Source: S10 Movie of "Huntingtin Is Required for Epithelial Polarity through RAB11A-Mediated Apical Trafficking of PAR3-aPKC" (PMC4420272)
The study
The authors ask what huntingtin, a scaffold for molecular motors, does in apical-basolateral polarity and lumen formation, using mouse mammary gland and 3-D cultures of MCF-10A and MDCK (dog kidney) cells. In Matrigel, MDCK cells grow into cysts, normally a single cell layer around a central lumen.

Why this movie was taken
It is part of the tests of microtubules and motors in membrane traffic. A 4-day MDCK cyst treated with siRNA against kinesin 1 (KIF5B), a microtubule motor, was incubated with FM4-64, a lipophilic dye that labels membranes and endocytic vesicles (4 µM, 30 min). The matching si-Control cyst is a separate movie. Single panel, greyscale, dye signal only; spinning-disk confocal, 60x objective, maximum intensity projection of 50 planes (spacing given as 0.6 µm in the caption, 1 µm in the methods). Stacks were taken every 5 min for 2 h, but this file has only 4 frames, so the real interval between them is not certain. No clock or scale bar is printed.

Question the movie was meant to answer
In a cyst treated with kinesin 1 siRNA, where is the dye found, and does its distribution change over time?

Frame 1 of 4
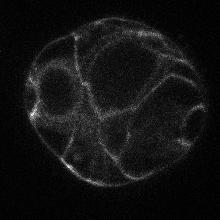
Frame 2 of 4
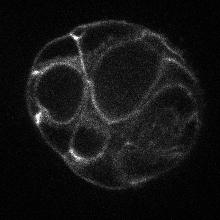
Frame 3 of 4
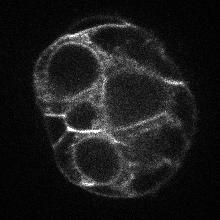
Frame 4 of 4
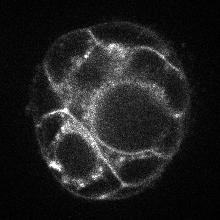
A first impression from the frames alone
Neighbouring cells handle the same dye differently: coarse clumps in one, diffuse haze in the others. Seen: on one side of the straight lateral contact the dye forms bright clumps around the oval and on its basal side; on the other side it is mostly a fine, hazy collar. All cells received the same dye. Inference: cells may differ in knockdown depth, since siRNA is diluted unevenly as cells divide during 4 days of growth, or in endosome maturation or polarity state. If knockdown is mosaic, the cyst contains its own comparison, and whole-cyst averages would hide the phenotype. A focal-depth difference between the two cells could also contribute.

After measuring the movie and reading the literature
Dye clumps around one of several small cavities
In the last image of one kidney-cell cyst with less kinesin 1, a membrane dye sits in bright lumps around a small cavity and is hazier around most of the large cavity beside it, but similar lumps occur elsewhere in the cyst and nothing shows that the cells involved differ in kinesin.

In control MDCK cysts FM4-64 moves from the basolateral membrane to vesicles under the apical surface and on to the apical membrane by 2 h. In this kinesin 1 siRNA cyst the reader saw clumps round a lower-left oval, haze round the large central space, and suggested unequal knockdown. The test of that idea, KIF5B per cell, cannot be run here, so its cause is untested.

The clumps are real in this 1 cyst and 1 frame. The two collars carry the same mean dye (85.9 and 84.7) but different fine contrast (0.257 and 0.139), far above simulated noise. With membranes masked the ratio is 1.56-1.64 over five mask choices, and the oval has 4.77 round blobs per 1000 px against 2.20, the highest of 14 lumen collars scored. That last result speaks for something local.

The two-sided description is too clean. The central collar holds 10 blobs to the oval's 8, and equally strong clumps lie at the top and right. The oval may be a small lumen shared by several cells, as expected in multi-lumen cysts; its interior is brighter than three crescents that look like nuclei, but two other peripheral dark spaces are not clearly darker. Cell or lumen is undecided.

Unevenness of this size does not need kinesin siRNA. Sectors of four single-lumen cysts differ 1.5- to 2.45-fold after the same masking, and 1 of 3 lumens in the stable shHTT1 cyst is clumpier than its neighbours, though less so. siRNA dilution cannot act there. In this experiment cells were transfected, replated as single cells after 24 h and grown 4 days; the western band is reduced, not absent. Mosaic knockdown remains possible.

Fig 5J labels the four images 30, 40, 60 and 120 min. In frame 3 all 4 scored lumens have few blobs, so clumping is seen at 120 min only, in a changed layout, and cells cannot be followed. Dark interiors suggest a thin section despite the caption, so section level may contribute.

The paper prints the frame and reports impaired trafficking, without comment on the difference inside the cyst. S5 Fig adds only normal kinesin localisation. KIF5B loss already aggregates lysosomes in HeLa cells (PMC2647799); what is left as new is the uneven clumping between lumens.

My reading: ordinary unevenness of trapped endosomes and section level (55%), lumen-specific state (22%), mosaic knockdown (15%).

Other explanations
Lumen-specific state, e.g. a small or young lumen with immature apical delivery (about 22%). For: highest blob density of 14 collars; weaker parallel in S2, 1 of 3 lumens. Against: 4 of 4 lumens scored in frame 3 have low density (0.72-1.56), so it is not general to small lumens, unless it develops only by 120 min, as the time labels allow.
Mosaic knockdown depth (about 15%). For: transient Lipofectamine transfection, 4 days of growth; western band reduced, not absent. Against: cysts seeded from single-cell suspension, clumps on both sides, unevenness also in a stable shRNA cyst and in cysts without KIF5B siRNA. Not excluded: no per-cell KIF5B image.
Endosome maturation or a sick cell (about 7%): no marker, one time point.
Noise, compression or clipping (about 1%): rejected by simulation; clipping affects only the brightest pixels.

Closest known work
Nearest opened: PMC2647799 (passages): KIF5B siRNA in HeLa gives peripheral lysosome aggregates; in MCF-7, autophagosomes gather round the nucleus. Same: clumping of endolysosomal organelles after KIF5B loss. Differs: flat cancer cells, no FM dye, no lumen. Left as new: only the uneven clumping between lumens in one MDCK cyst.
PMC4420272 (source, opened passages and figures): same frame, vesicle trafficking defect. Differs: no comparison inside a cyst.
PMC4736046 (opened passages): CLIC4-depleted MDCK cysts keep apical proteins in ectopic vacuoles or lumens. Differs: other gene, fixed markers.
PMC9131125 (search opening only): cell-to-cell variability of internalization, by flow cytometry.

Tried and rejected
Shot noise. A clean two-sided split. Whole-cyst blob count (24 in si-kinesin 1 frame 4, 7-15 in the other movies' frame 4): it goes against an 'ordinary' reading, but it includes membrane junctions and is not scaled to cyst size, so it is not relied on. Unmasked elliptical collars: 0.199 vs 0.156 in frame 4, and 0.221 for the lower-left lumen of frame 3, mostly membrane contacts; masked it falls to 0.149. Three 'inf' values in a check were not reproduced; recomputed in a check. Following clumps back in time: not possible across 60 min. Searches for mosaic cysts and single-cell siRNA variability found no direct match.

